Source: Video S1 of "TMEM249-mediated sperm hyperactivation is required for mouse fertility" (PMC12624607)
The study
The authors delete exons 1-5 of Tmem249 in mice with CRISPR/Cas9 and examine male fertility, sperm production and sperm movement. TMEM249 was previously suggested to be an additional component of CatSper, the calcium channel of the sperm tail (flagellum).

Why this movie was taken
It compares the movement of sperm from two genotypes side by side. Left panel (A): Tmem249+/+ (control). Right panel (B): Tmem249-/- (knockout). The printed label reads "TYH medium, uncapacitated". The text cites Videos S1 and S2 together for 10 or 90 min in capacitating conditions; this one is probably the early, 10 min condition, but that is not certain. The image is greyscale, and no fluorescent marker is mentioned. Head-tethered sperm are assigned to other videos (S3-6), so these are presumably untethered. Frame interval, playback speed and scale are not given for this movie.

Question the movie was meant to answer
In uncapacitated medium, do sperm of the two genotypes differ in how they swim and how their flagella bend, and if so, in what way?

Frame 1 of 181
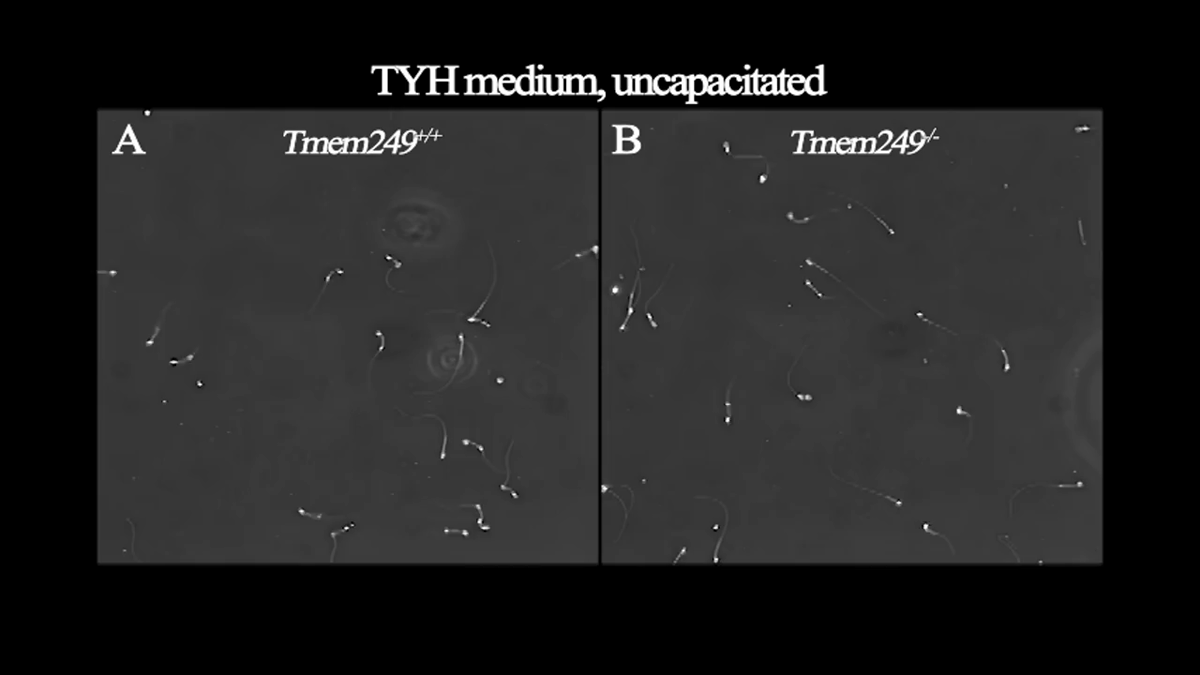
These are mouse sperm, each with a head, a mitochondria-packed midpiece and a long, thin principal piece. Dynein motors along the axoneme slide microtubule doublets against each other, and alternating sliding on opposite sides produces the travelling bends that push the cell forward. Calcium biases that sliding. In other work, CatSper in the principal piece opens as the cytoplasm becomes alkaline, and the resulting calcium entry supports the deep, asymmetric bends of hyperactivation during capacitation. Before capacitation CatSper is less active, so this comparison asks whether TMEM249 already matters for baseline beating.

Both genotypes have made sperm with recognizable heads and long flagella, so losing TMEM249 does not prevent flagellar assembly in these cells. Many cells in both panels carry a second bright spot about a midpiece length behind the head, probably the midpiece–principal piece junction, perhaps with retained cytoplasmic droplet. Several control sperm are sharply angled there, as in the close-up, while others are smoothly curved. Several knockout flagella extend nearly straight, but others are curved. A single frame catches each cell at an arbitrary beat phase, and thin tails drop out of focus, so this hint of a difference in bending, and whether the cells are swimming at all, must wait for later frames.

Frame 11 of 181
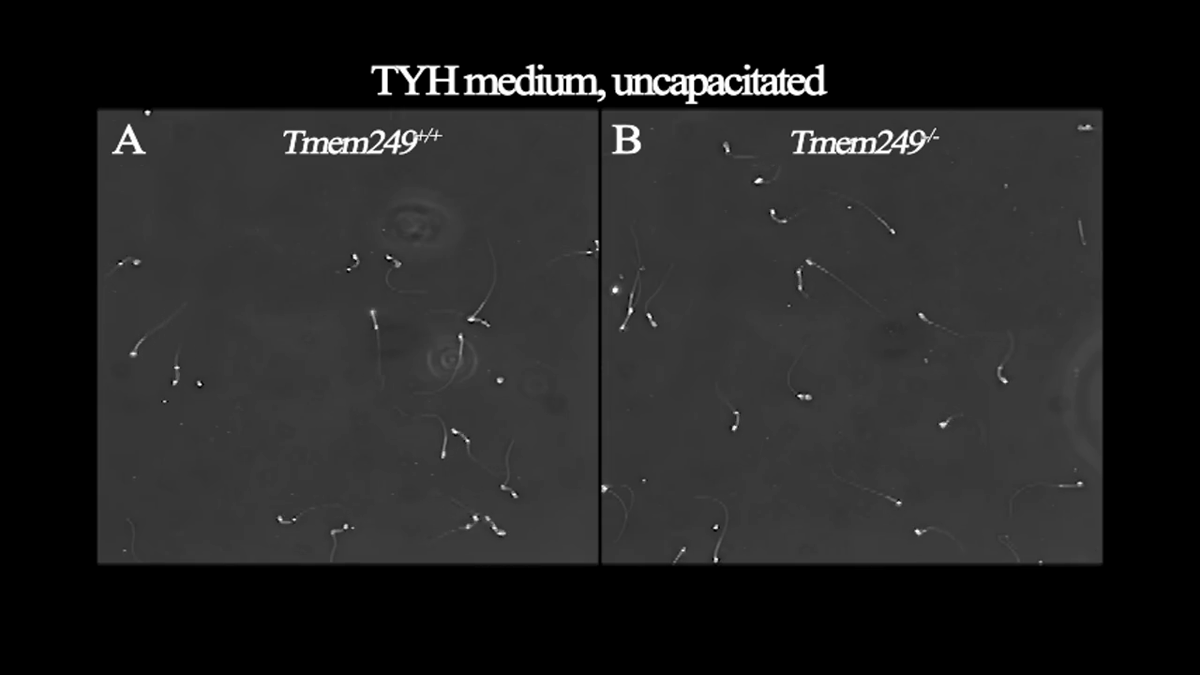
Both genotypes contain sperm that are actively beating and swimming head-first before capacitation, so losing TMEM249 does not abolish dynein-driven bending or forward propulsion in these cells. Several control sperm advance while the midpiece flexes and straightens, most clearly the cell near the bottom of the close-up, which hooks to both sides with straighter phases between. Knockout swimmers also cycle: the upper one switches between a U-shaped and a straighter midpiece as it advances. Displacements overlap between the panels. What may already differ is heading: a far-side knockout carries its head about 50° round a small circle, and the other traceable knockouts also begin to curve. Some controls turn too, so so short an interval cannot separate the genotypes.

Each panel also holds sperm that barely move, probably dead, quiescent or stuck to the glass. This weakens my earlier hint: several of the straight knockout flagella and some sharply angled control ones belong to these still cells, so their shape says little about beating. Such baseline motility fits other work in which sperm lacking CatSper still swim but cannot hyperactivate [PMC10055175].

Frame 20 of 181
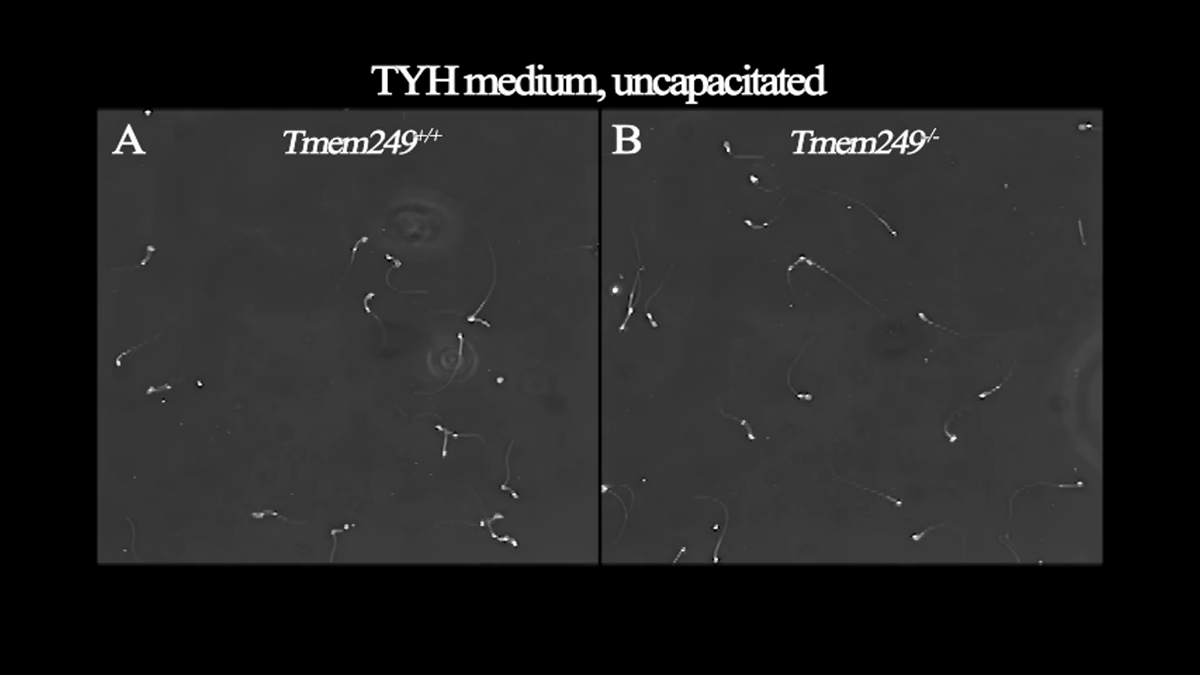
Sperm of both genotypes keep cycling through midpiece bends while moving head-first, as expected if dynein activity is switching repeatedly between opposing sides of the axoneme. The control cell beside the small immobile particles hooks one way, straightens, then folds into a deep V toward the opposite side and straightens again, covering as much ground as its neighbours. The upper knockout swimmer straightens from a U and returns to it toward the same side. The fastest traceable cells cover similar distances in the two panels, so my earlier suggestion of slightly shorter knockout displacements is not supported here.

A deep bend alone therefore does not mark hyperactivation or distinguish the genotypes, but path direction may. Five unobstructed controls change heading by less than about 10°, whereas the five freely moving knockouts curve: the far-side pair swing round by roughly 50° each, in opposite senses, the wide-arcing upper cell by less. One control near the panel's lower inner part curves too. TMEM249 may therefore matter for keeping a straight course rather than for making thrust. The still cells in both panels remain still, consistent with immotile or stuck sperm.

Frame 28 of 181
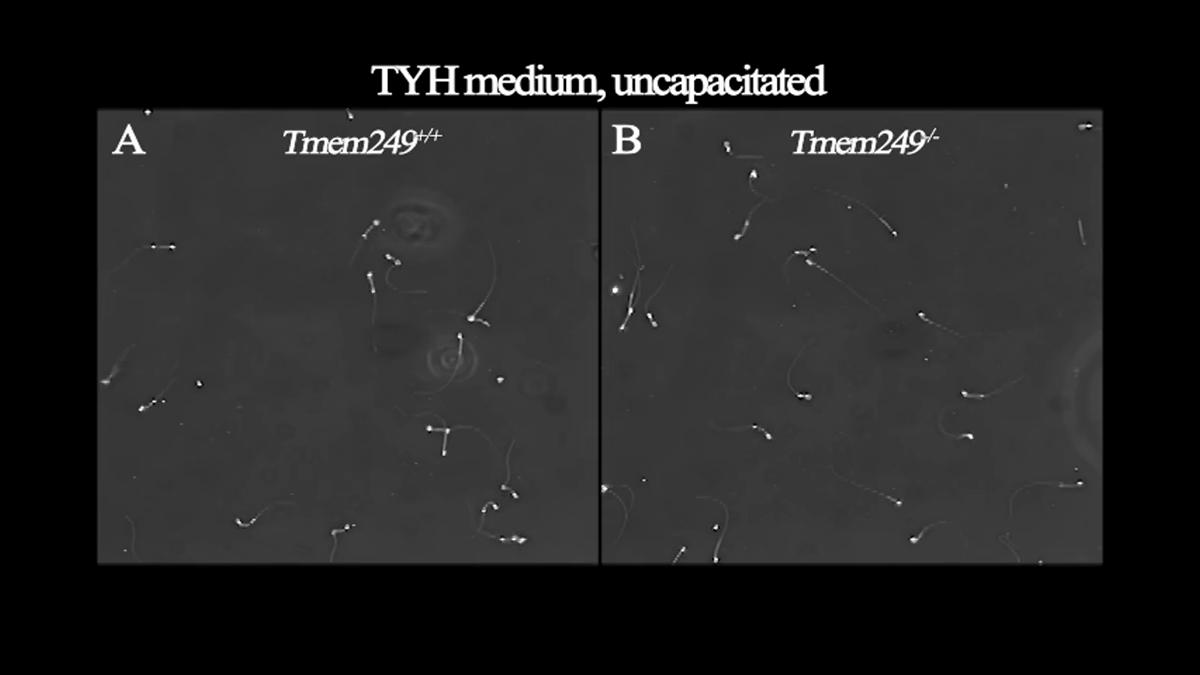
Two control sperm now show the midpiece bending to opposite sides, the pattern expected when dynein activity alternates across the axoneme or the cell rolls over between beats. The cell near the panel's outer edge swings its head to one side, curls it to the other a few frames later, then straightens as it advances along its tail axis. The cell beside the small immobile particles also reverses its bend. Such alternation tends to cancel turning, and both keep nearly the same heading.

Knockout swimmers also cycle between bent and straighter midpieces and keep advancing, but their turning accumulates. The far-side lower one swings its head from downward to sideways, a further 70° or so in the same sense, and has now gone half way round a small circle. The far-side upper one and two others turn about 35°, each in the sense it had before. In other work, sperm lacking this same protein swim in circles because they cannot roll about their long axis [PMC10055175]. Rolling lets an asymmetric beat average out to a straight path [PMC4354980], so missing rolls would explain these curves, though rolling itself is not resolved here. Speeds overlap between genotypes, and the still cells remain in place.

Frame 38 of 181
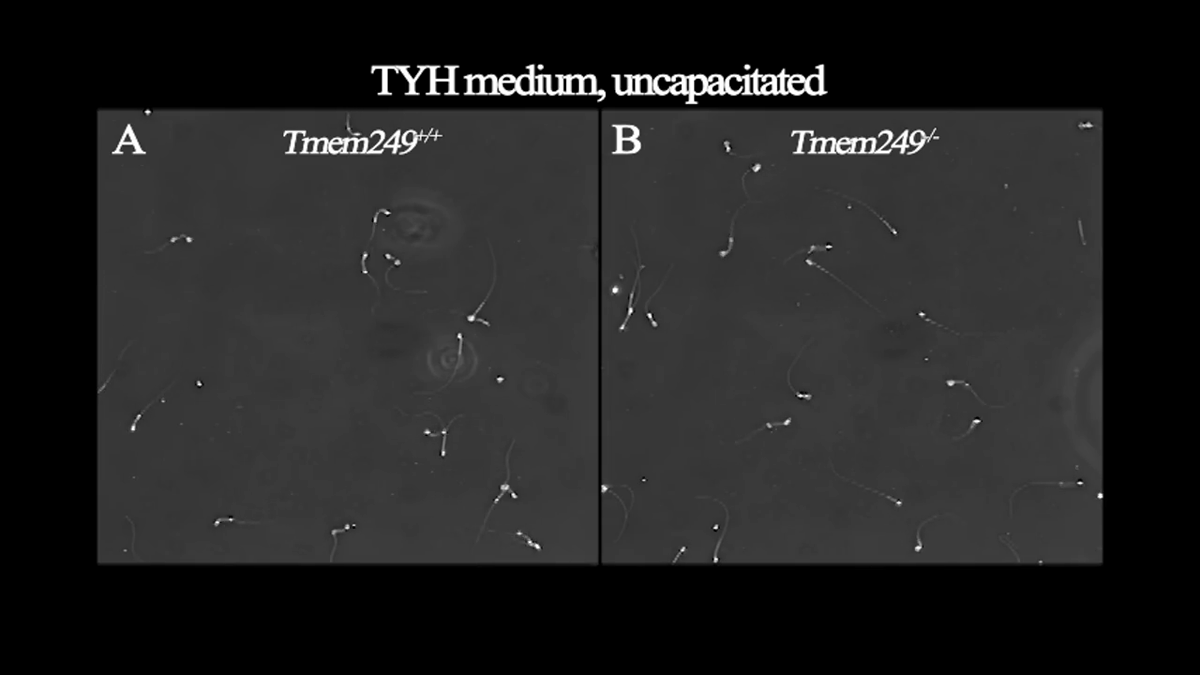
The control cell nearest the upper outer corner gives the clearest view of a balanced beat: its head swings to one side, then the other, and back within a few frames, straightens, then arches again, while the cell advances along nearly the same line. This supports bending that alternates between opposing sides, with the successive turns largely cancelling. Another control sperm carries its head out of view at the panel edge, leaving only its tail, so it too is progressing.

Knockout sperm also remain motile, but on curved paths. The swimmer in the panel's lower middle goes from pointing slightly downward to slightly upward; most of that is its whole body rotating about 35° anticlockwise, so it is weak evidence for alternating bends. The upper swimmer repeatedly hooks toward the same side, straightens between hooks, and arcs more gently. The far-side lower cell turns through about a right angle. Speeds still overlap with those of controls. TMEM249 is therefore dispensable for basal propulsion in these cells, while its loss goes with a persistent turn, probably because a one-sided beat is no longer averaged out by rolling.

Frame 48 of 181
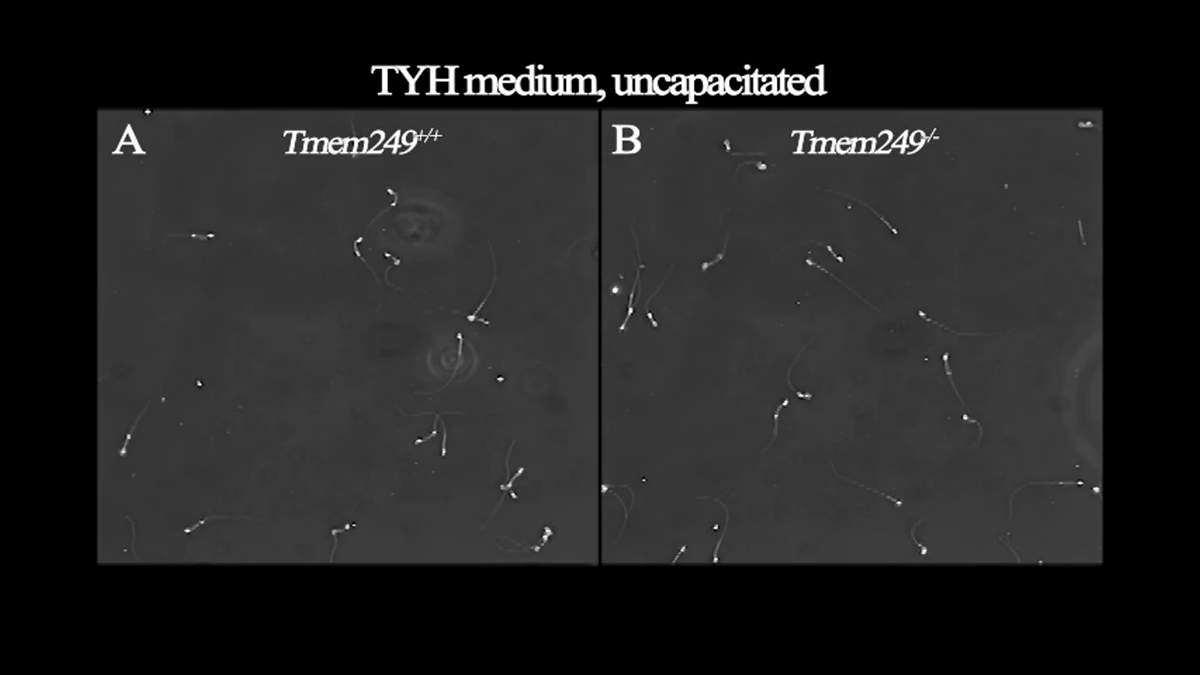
Sperm of both genotypes keep swimming on uncapacitated beats, and the control near the upper outer corner still has the most balanced one. Its head swings up and down across its line of travel several times, ending nearly straight and farther along much the same heading, so bends on opposite sides again appear to cancel. The control lower at the outer edge also swings its head and straightens while advancing.

Among knockouts, the lower-middle swimmer rotates from sideways toward the upper part of the panel and ends beside a still sperm. It turns no faster than before it came near, about 36° over this interval, so contact with that neighbour is not needed to explain the turn; it is continuing along an anticlockwise circle. A far-side knockout alternates between a hook to one side and a straighter midpiece, turning about as much clockwise. Its deep hooks all point away from the centre of its circle, as a beat with a fixed bias in a cell that does not roll would produce. The speeds of the two genotypes still overlap, so basal propulsion looks intact even though steering does not.

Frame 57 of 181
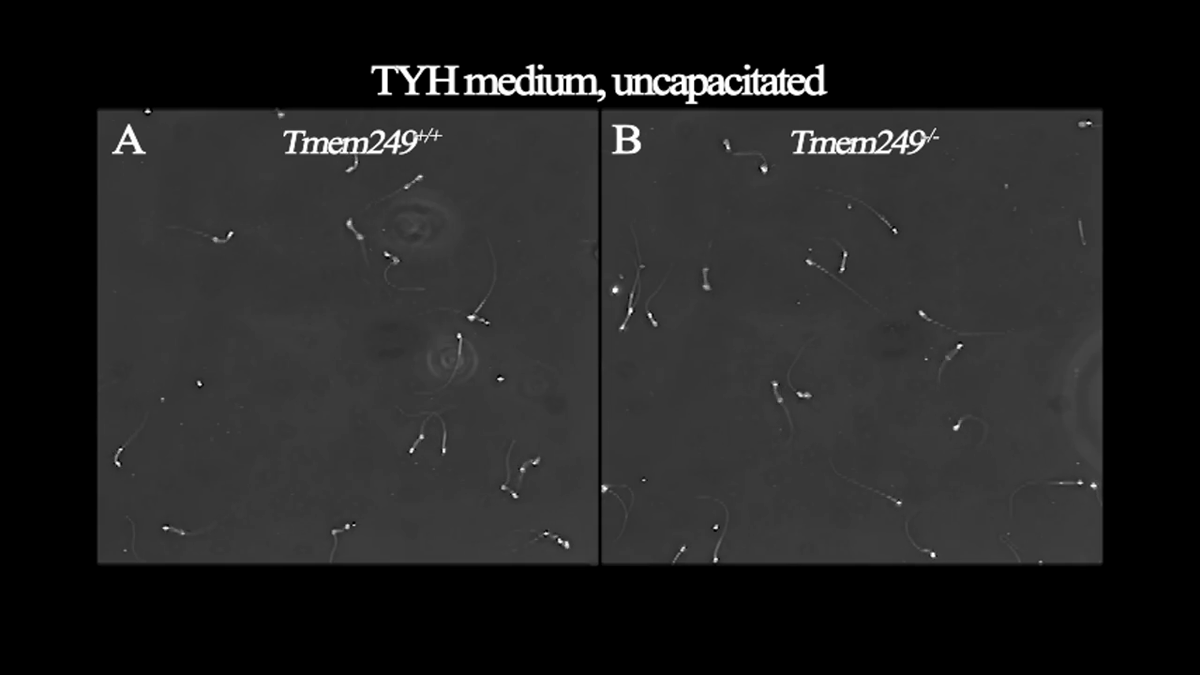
Control sperm now show that one-sided bending is not unusual before capacitation. The cell near the upper outer corner keeps alternating its head to either side while advancing along nearly the same line. The upper-central control instead hooks repeatedly toward one side and straightens between hooks, yet still progresses with little change of heading. A brief one-sided phase therefore need not turn a cell; opposite bends at other times, or rolling, would cancel it. Another control comes in head-first beneath the genotype label.

The knockouts combine one-sided bending with lasting turns. The lower-middle cell moves on past the still sperm, so it did not stick there, and goes on rotating anticlockwise by about as much as before. The wide-arcing upper knockout, now heading down, hooks deeply toward the same side, straightens and hooks again as its arc continues. The far-side lower one completes its first full small circle about now. All five translating knockouts keep the turning sense they started with, as expected if their beat is biased and the cell keeps the same face toward the glass. Their speeds remain within the range of the controls.

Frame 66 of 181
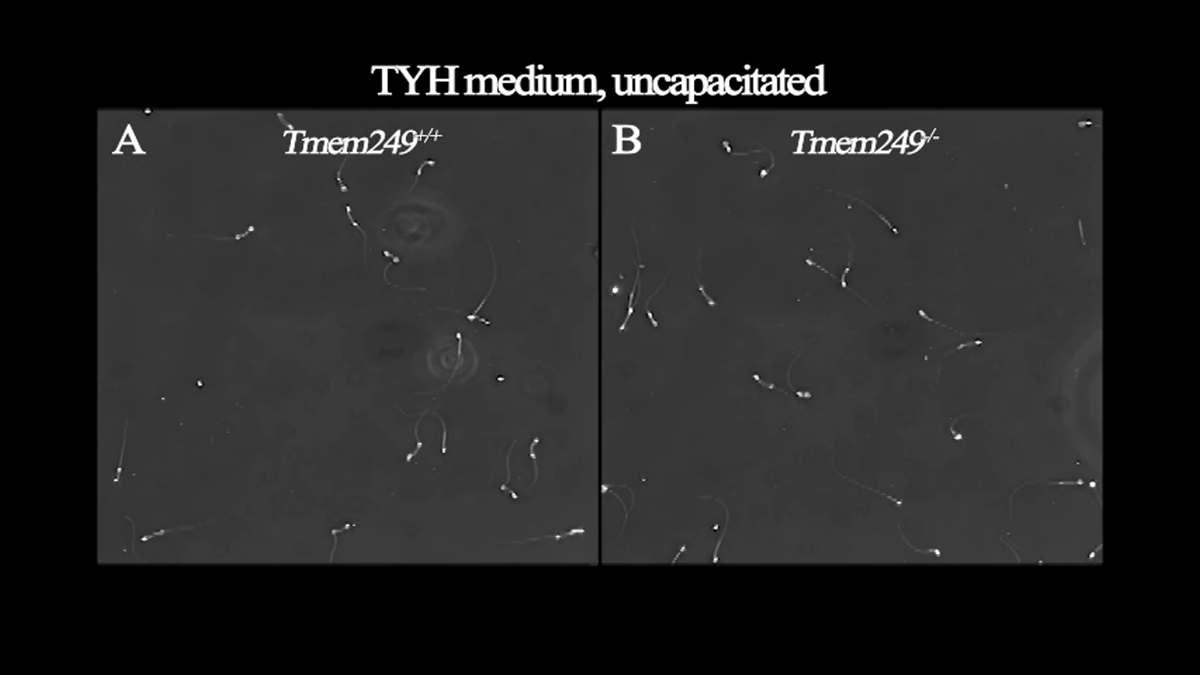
Sperm of both genotypes keep propelling themselves with rhythmic midpiece bends, and the control swimming up toward the genotype label now shows clear reversal. Its head hooks to one side, straightens, hooks to the other and swings back as it advances, consistent with alternating dynein sliding or with rolling. Its inner neighbour, which hooked to one side in the last interval, now hooks mainly to the opposite side. Such a switch of a whole run of hooks is what a half-roll would look like, and it keeps that cell's path nearly straight. The control coming down from beneath the label now nearly meets the first one head-to-head.

The knockouts show no such switch in turning. The lower-middle cell goes on round to sideways, the next step of one steady anticlockwise turn rather than a change of mind. The far-side upper knockout alternates hooked and straight midpieces while its heading rotates clockwise by a similar amount, and its lower partner turns almost twice as fast the other way. Five translating knockouts now share this behaviour, against only a few curving controls, so altered steering after TMEM249 loss is probable. Several knockouts still keep pace with controls.

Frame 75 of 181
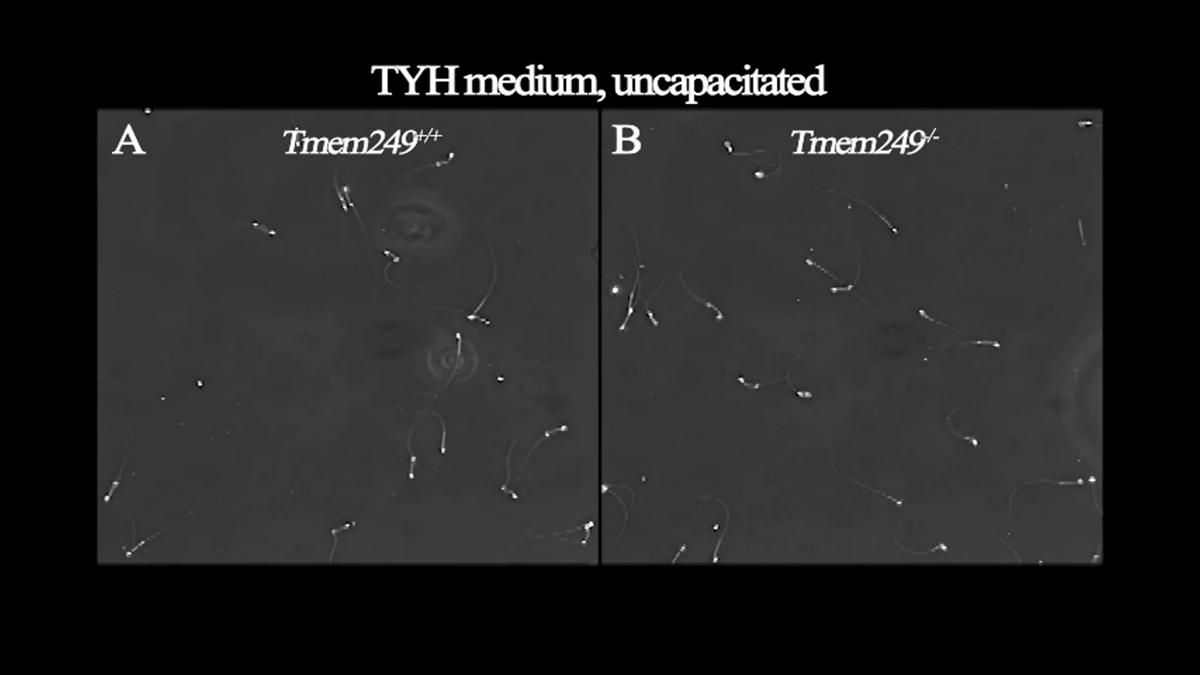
Control sperm keep beating as they meet: the two approaching head-on bring their heads together, keep flexing and end side by side, facing opposite ways. Close passage or brief contact does not stop their axonemal motors, though overlapping cells hide whether they touch. The control swimming inward from the outer side arches one way, straightens, then forms the opposite U as it advances on a nearly unchanged heading, a clear sign of bending that alternates between sides.

The control in the panel's lower inner part veers from upward to sideways while still progressing, so controls can turn. What sets the knockouts apart is that their turning does not stop or reverse. The lower-middle knockout rotates another 35° or so anticlockwise as it leaves its still neighbour behind. The far-side upper one hooks mainly to one side, straightens and turns clockwise, and its lower partner sweeps on round its small circle. The wide-arcing knockout also keeps its gentler bend, hooking each time toward the outside of its arc.

Path speeds overlap, with only the fastest controls ahead of the fastest knockouts. Propulsion clearly persists without TMEM249.

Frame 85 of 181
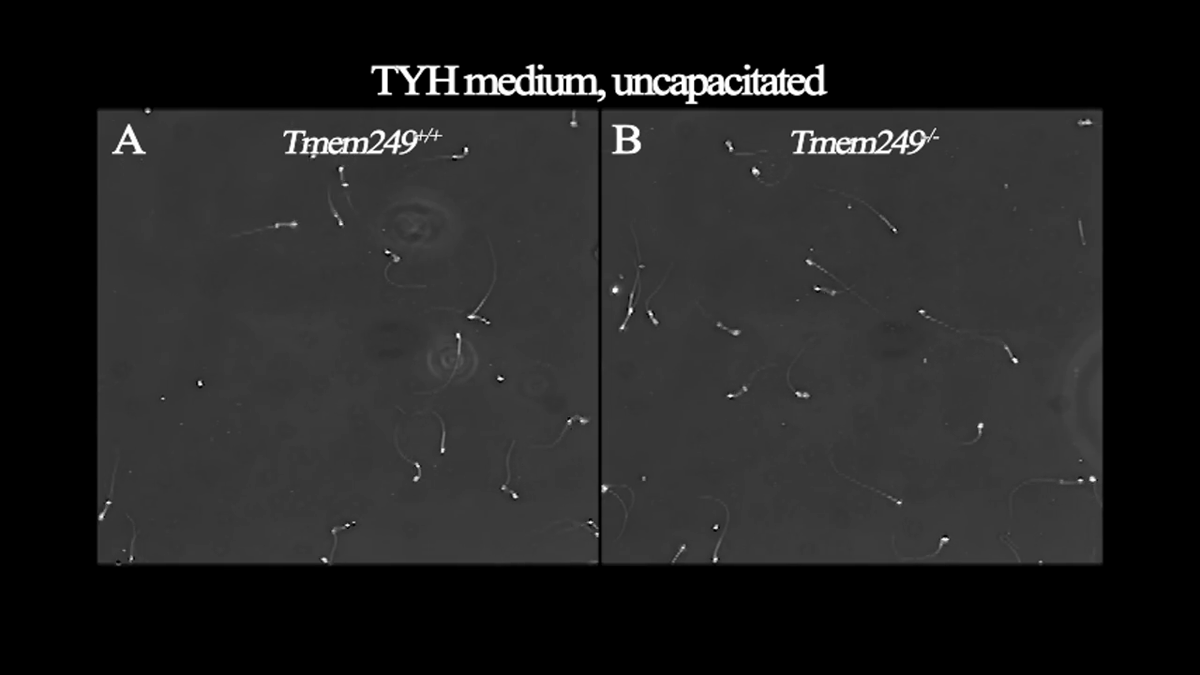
Control sperm separate after their close encounter: the two that met head-on slide past each other, flex apart and keep their opposite headings. Any contact was therefore brief, with no lasting adhesion and no stalling of the axonemal motors. The control swimming inward travels on with shallower bends than its earlier U shapes, so bend amplitude varies within one cell. Another, near the top, repeatedly hooks its head to one side and straightens without a clear opposite bend, yet advances along nearly the same line. An asymmetric midpiece bend therefore need not turn the cell; cell rolling or compensating bends farther down the tail could explain that.

In the knockouts, bias does turn the cell. The far-side upper one goes from sideways toward downward while covering about as much ground as the inward-swimming control. Its lower partner comes from downward round to upward on a much smaller circle; its net progress is small because its path closes, not because it stops swimming. The lower-middle and wide-arcing knockouts turn on in their own fixed senses. Basal propulsion persists without TMEM249, but the ability to cancel a one-sided beat appears to be lost.

